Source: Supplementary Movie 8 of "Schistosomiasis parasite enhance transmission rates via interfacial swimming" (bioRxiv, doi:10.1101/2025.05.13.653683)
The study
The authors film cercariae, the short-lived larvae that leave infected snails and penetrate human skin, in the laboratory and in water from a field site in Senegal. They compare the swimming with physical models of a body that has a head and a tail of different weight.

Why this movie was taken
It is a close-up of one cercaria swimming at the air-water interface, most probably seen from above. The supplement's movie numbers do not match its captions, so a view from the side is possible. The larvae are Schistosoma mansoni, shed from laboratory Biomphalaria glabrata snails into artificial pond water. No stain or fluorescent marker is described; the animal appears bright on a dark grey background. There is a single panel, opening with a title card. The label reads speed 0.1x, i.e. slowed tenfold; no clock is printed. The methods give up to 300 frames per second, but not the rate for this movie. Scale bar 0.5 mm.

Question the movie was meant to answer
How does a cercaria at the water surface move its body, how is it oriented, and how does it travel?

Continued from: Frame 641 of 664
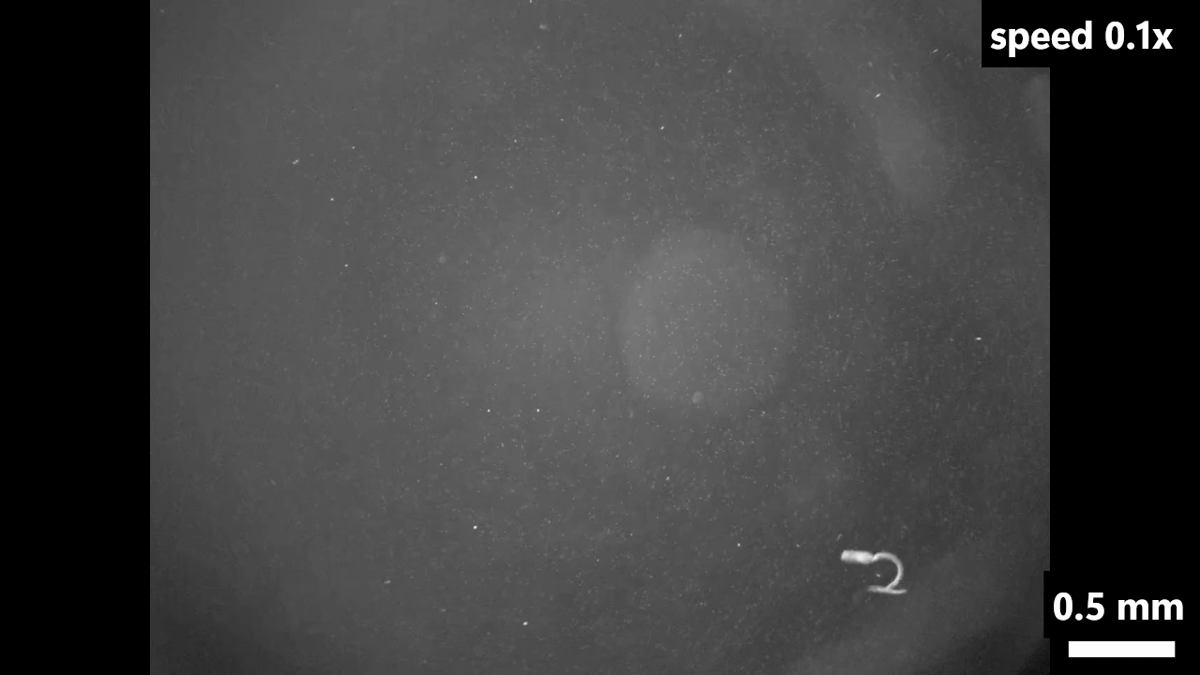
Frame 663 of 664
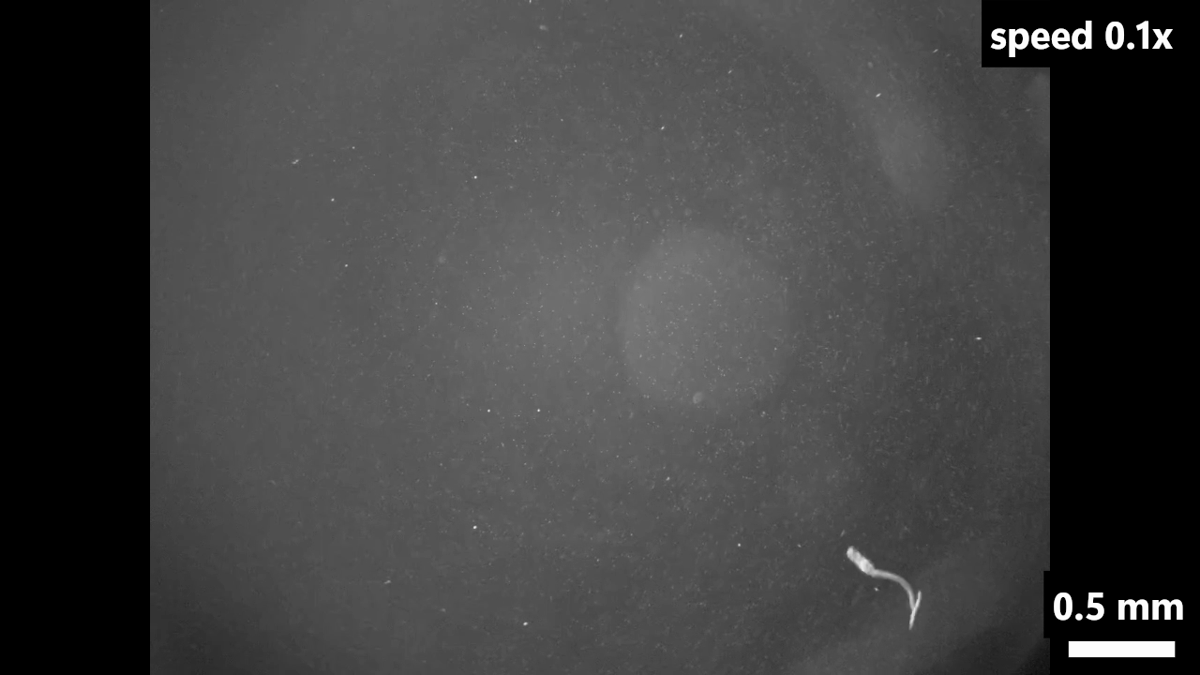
The cercaria's tail is still driving it furcae-first when the movie ends, but the opposite hook now holds longer than the first one. From deep hook to S-shape takes about 7 frames on one side and 11 on the other. The second hook stays closed for about 4 frames while the furcae swing into line with the path and neither end advances much, perhaps because that muscle set relaxes later or its opponents start later. The bias is not new: this hook has lasted about 13.3 frames on average, the other 12.0, and the course has curved toward the hollow of the longer hook.

The near-mirror S-shapes are 15 frames apart and 0.04–0.05 mm farther along, so this uneven timing has not reduced the usual half-beat gain. The beat takes about 26 frames. The openings push the furcae forward about 0.1–0.15 mm against 0.03–0.05 mm of head recoil; in the closure between them the ends nearly balance, but the body as a whole moves forward about 0.04 mm as the head is drawn in.

A headward-bending tail, with the head trailing and counter-turning, remains the best account. No visible pause or abrupt turn ended the run; muscle activity and the surface's own contribution remain untested here.

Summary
The cercaria swims tail-first, powered by its flexing tail. From frame 71 to 663, about 2 s of real time if all 300 frames per second were kept, no pause is visible. The tail bends into a deep hook on one side, passes through an S-shape, and hooks the other way. Bends arise near the furcae and move toward the head, where they linger. Alternating contraction of opposed longitudinal muscles is the likely drive. Closing draws the head forward about 0.08 mm while the tail end slips back 0.05–0.06 mm; opening pushes the tail end forward about 0.1 mm while the head recoils about 0.04 mm. The outline's centre advances in both phases, about twice as much during closing. A beat averages 25 frames (24–28; about 12 Hz) and gains nearly 0.09 mm. The whole run covers about 2 mm, roughly 1 mm/s. One slow stretch near frames 430–510 recovers, so fatigue is not progressive. The head swings 60–70° to either side, probably balancing the tail's torque. The course is not straight: it turns steadily to one side by about 60°.

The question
The movie answers it largely, with help from one companion. Movement and travel are clear: the tail alternates deep hooks (frames 411, 423, 437) through S-shapes (331, 341, 417, 429, 663), and the larva advances furcae-first with the head trailing. The body's length along its midline stays nearly constant through the beat, so bending lies close to the plane of view. A companion side view from the same study shows the interface as a line, with a larva just beneath it: the furcal end touches the surface, the head hangs slightly lower, and the furcae lead. Here no such line is seen, so this view is most probably from above and the tail sweeps nearly parallel to the surface. The movie has no bulk-water comparison, so it cannot show what the surface contributes. Speeds depend on the assumed frame rate.

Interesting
First, S-shapes hold two opposite bends at once (frames 341, 663). Muscle activation may be staggered from furcae to head, or drag may delay bending. I am confident of the headward bend and unsure of its cause. Calcium imaging of tail muscle, or beating in more viscous medium, could separate these.

Second, the furcae turn from broadside to nearly end-on within each beat, yet slip during closure, including while they are broadside. They may ease forward sliding more than they anchor, and by touching the surface they may also hold the larva there. I am sure of the turning, less of its function. Removing the furcae, tracking flow around them, and testing whether the joint swivels in relaxed larvae would help.

Third, the course turns toward the hollow of one hook, and that hook lasts longer in 22 of 23 beats (13.3 against 12.0 frames on average) and bends about 10° deeper. A lasting left–right bias in muscle timing could therefore steer the larva. Background specks barely shift, by at most about 0.05 mm, so carriage by a current is unlikely unless those specks lie off the surface. In a companion overview of a dish, many larvae trace arcs and circles, so such turning is common there. I am sure of the curve and the bias, and unsure that one causes the other. Tracking half-stroke timing against turning in many larvae, including any that turn the other way, would test it.

